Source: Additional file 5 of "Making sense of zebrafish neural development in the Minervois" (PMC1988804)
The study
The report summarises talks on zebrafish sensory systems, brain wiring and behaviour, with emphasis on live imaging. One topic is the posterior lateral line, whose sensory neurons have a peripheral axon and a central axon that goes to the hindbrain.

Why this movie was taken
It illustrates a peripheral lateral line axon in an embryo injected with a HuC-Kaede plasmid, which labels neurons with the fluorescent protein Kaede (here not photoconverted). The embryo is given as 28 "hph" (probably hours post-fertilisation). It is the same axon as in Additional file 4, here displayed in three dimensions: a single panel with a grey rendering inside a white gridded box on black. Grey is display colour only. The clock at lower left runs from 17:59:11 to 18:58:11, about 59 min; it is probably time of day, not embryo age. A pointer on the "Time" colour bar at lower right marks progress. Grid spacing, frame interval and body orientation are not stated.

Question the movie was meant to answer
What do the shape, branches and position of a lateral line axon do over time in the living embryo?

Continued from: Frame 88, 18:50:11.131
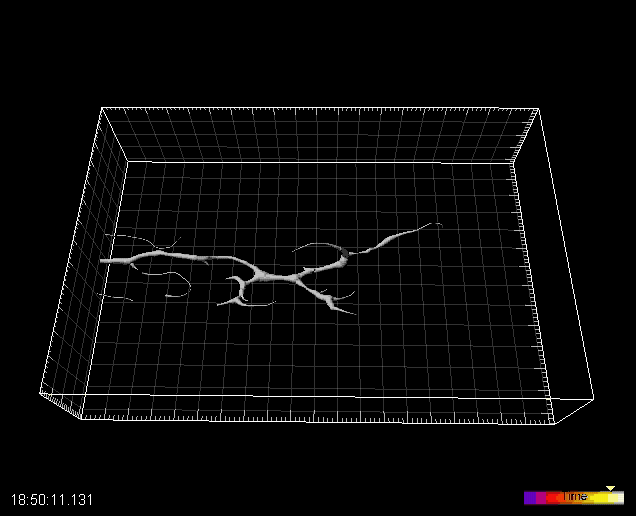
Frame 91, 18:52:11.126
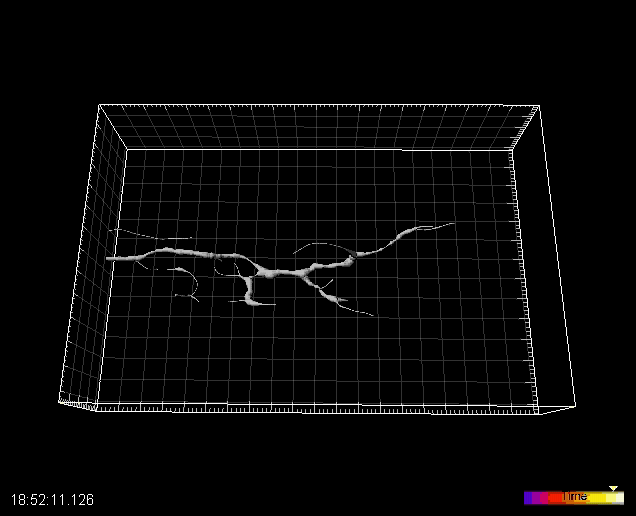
The axon shifts bulk outward along its distal branch while its other endings remodel. The branch's thick outer segment moves distally much farther than the bend, leaving a thinner link behind, and its tip reaches farther and splits. Cytoplasm, or an advancing growth-cone-like swelling, is therefore probably moving along this path; the small tilt cannot account for the difference. The leading arm's thread keeps its reach, so its retraction has at least paused.

The cluster's side branch loses most of its prongs as one filopodium lengthens distally, and its narrower, beaded base argues against steady filling.

The hooked branch becomes a straight column as its proximal prong thins. Fine threads from its upper end and the shaft now seem to form a loop, so bridging may recur, although contact is unproven.

Near the entry point, the curling thread gains a small swelling that lasts into the next minute and a forked tip, suggesting local cytoplasmic filling.

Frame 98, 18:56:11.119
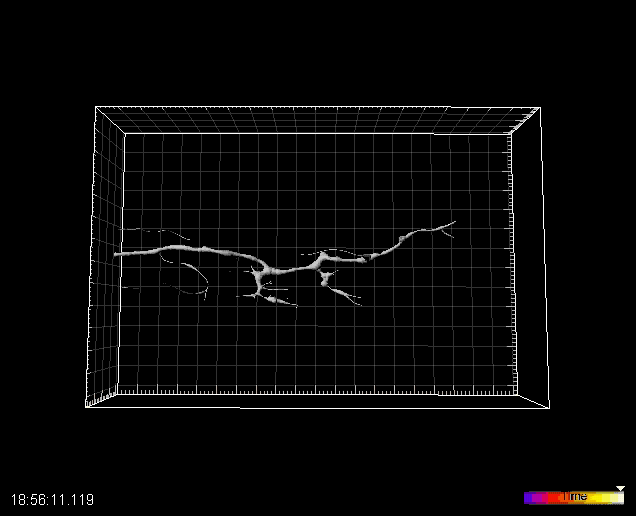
The axon shifts active probing onto the hooked branch and its distal tip, without clearly gaining length overall. The hooked branch's apparent loop with the shaft opens at 18:53, closes again at 18:54 and is gone by 18:55, so any bridge is brief and recurrent, if it is contact at all. By 18:55 the hooked branch bears several side filopodia and a thick, spindle-shaped distal foot. Cytoplasm is probably filling that process, and its gap from the branch may be only a thin, unrendered link.

The distal branch loses its thick outer segment as it smooths, and its tip forks into fine filopodia but barely advances. My suggestion of an advancing growth-cone-like swelling is therefore weakened; transient cytoplasmic redistribution fits better.

The cluster's side branch loses its long filopodium and becomes lumpy, while a bulge grows on the shaft at its base, suggesting that bulk is returning. The leading arm's thread lies flatter over the shaft, partly because of the tilt.

Near the entry point, the curling process thickens and forks, then thins by 18:56, so its filling was not sustained.

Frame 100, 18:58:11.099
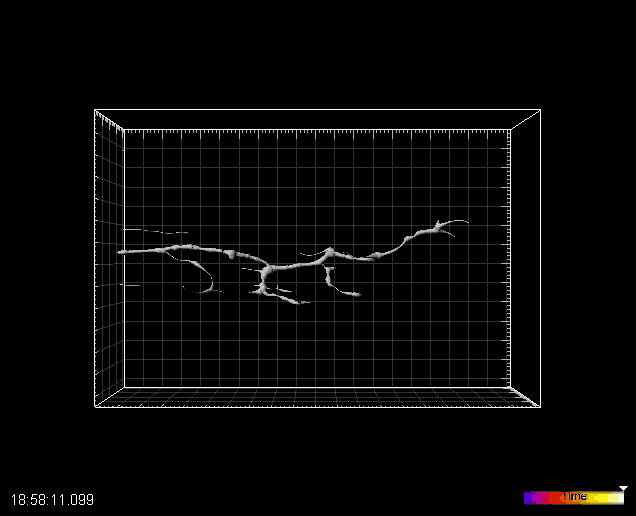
The axon ends the hour still probing at several sites, with its clearest new filopodium at the distal tip. The upper prong of the tip's fork extends into a long, curved process by 18:58, and a short spike rises at its thickened base. The gain exceeds the shift of the branch behind it, so actin-driven extension is likely.

Cytoplasm probably fills the hooked branch's foot, which joins the column as a continuous taper while side filopodia dwindle; the earlier gap was therefore probably a thin, unrendered link. The cluster's side branch loses its lumps and becomes a thin strand with a thicker end. Nearer the entry point, a fine filopodium at 18:57 is followed by a stout spur by 18:58, at about the part of the shaft that bore small spurs at 18:54 and 18:55, so this looks like a recurring protrusion site. The leading arm's thread looks shorter, though the shaft may hide part of it.

Across the hour, the shaft endures while its branches repeatedly fill, thin and regrow, so early bulk has not reliably predicted which would last.

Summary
A posterior lateral line neuron extends a peripheral axon whose shaft persists while its endings repeatedly probe, fill and thin. Actin-based filopodia probably make the first moves, and cytoplasm, perhaps with microtubules, follows into some of them. The axon starts forked at 17:59. One arm shrinks (18:01–18:12) while the other thickens, as its fine curving process fills from the base (18:01–18:04). From about 18:09, a new fine process leaves the outer bend. It gains stout branches by 18:20, mostly loses them by 18:22, forms a stalk by 18:24, and eventually fills into the smooth outward branch seen from 18:50. The former leading arm thins to a thread, so the axon's main path has switched branches. Side processes far behind the tip also turn over, and a few become lasting side branches (from about 18:36). The shaft and its branch sites meanwhile shift distally, and the shaft between the two main side branches lengthens. By 18:58 the axon reaches roughly four times as far into the volume as at the start, and a new filopodium is growing at its tip.

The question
The movie answers it partly. Shape and branching are clear: the axon tries, withdraws and replaces branches, and exploration continues along the shaft. The 17:59 and 18:58 frames share almost the same view, so the greater reach and the side branches between them are not tilt effects; 18:03, 18:27 and 18:40 show the steps between. Position is less certain. In the fixed-view recording of the same axon (Additional file 4), the tip gains about 65% of the volume's length, but a dim object ahead of it moves about 62% in the same hour and slows when the axon slows. Much of the gained reach may therefore be shared motion: drift of the tissue, or travel with a migrating cell group. Grid spacing is unstated, so I cannot give a speed in micrometres, and the finest processes may drop below the rendering threshold. What guides the axon is not tested.

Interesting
1. The thickest early arm loses to a later process from the outer bend. Branch choice may depend on microtubule capture or a cue from the migrating primordium, which supplies GDNF and is in close contact with pioneer growth cones in other work [PMC6718271]. I am confident of the switch but not of its cause. Imaging EB3 comets with a labelled primordium, then removing the primordium, would test this.

2. The axon does not move as a rigid whole. From 18:46 to 18:58 the shaft between the two main side branches roughly doubles in length, because the distal branch point keeps nearly the pace of the dim object ahead while the proximal one lags. Rigid drift cannot do this alone; stretching of a towed axon could, as could growth within the shaft or sliding of a branch point. Early peripheral axons are described as towed by the primordium [PMC12848573], but the dim object's identity is unknown. A labelled primordium, fixed landmarks in neighbouring tissue and docked mitochondria along the shaft would separate these; cutting the distal axon should cause recoil if it is under tension.

3. Side branches last many minutes well behind the tip, and at 18:58 the main ones project to the same side. They could be early contacts with cells left by the primordium, or leftover growth-cone protrusions. Fine threads that enter from outside the volume may belong to this neuron or to a following one. This is a guess. Labelling those cells and following the branches until hair cells form would decide.

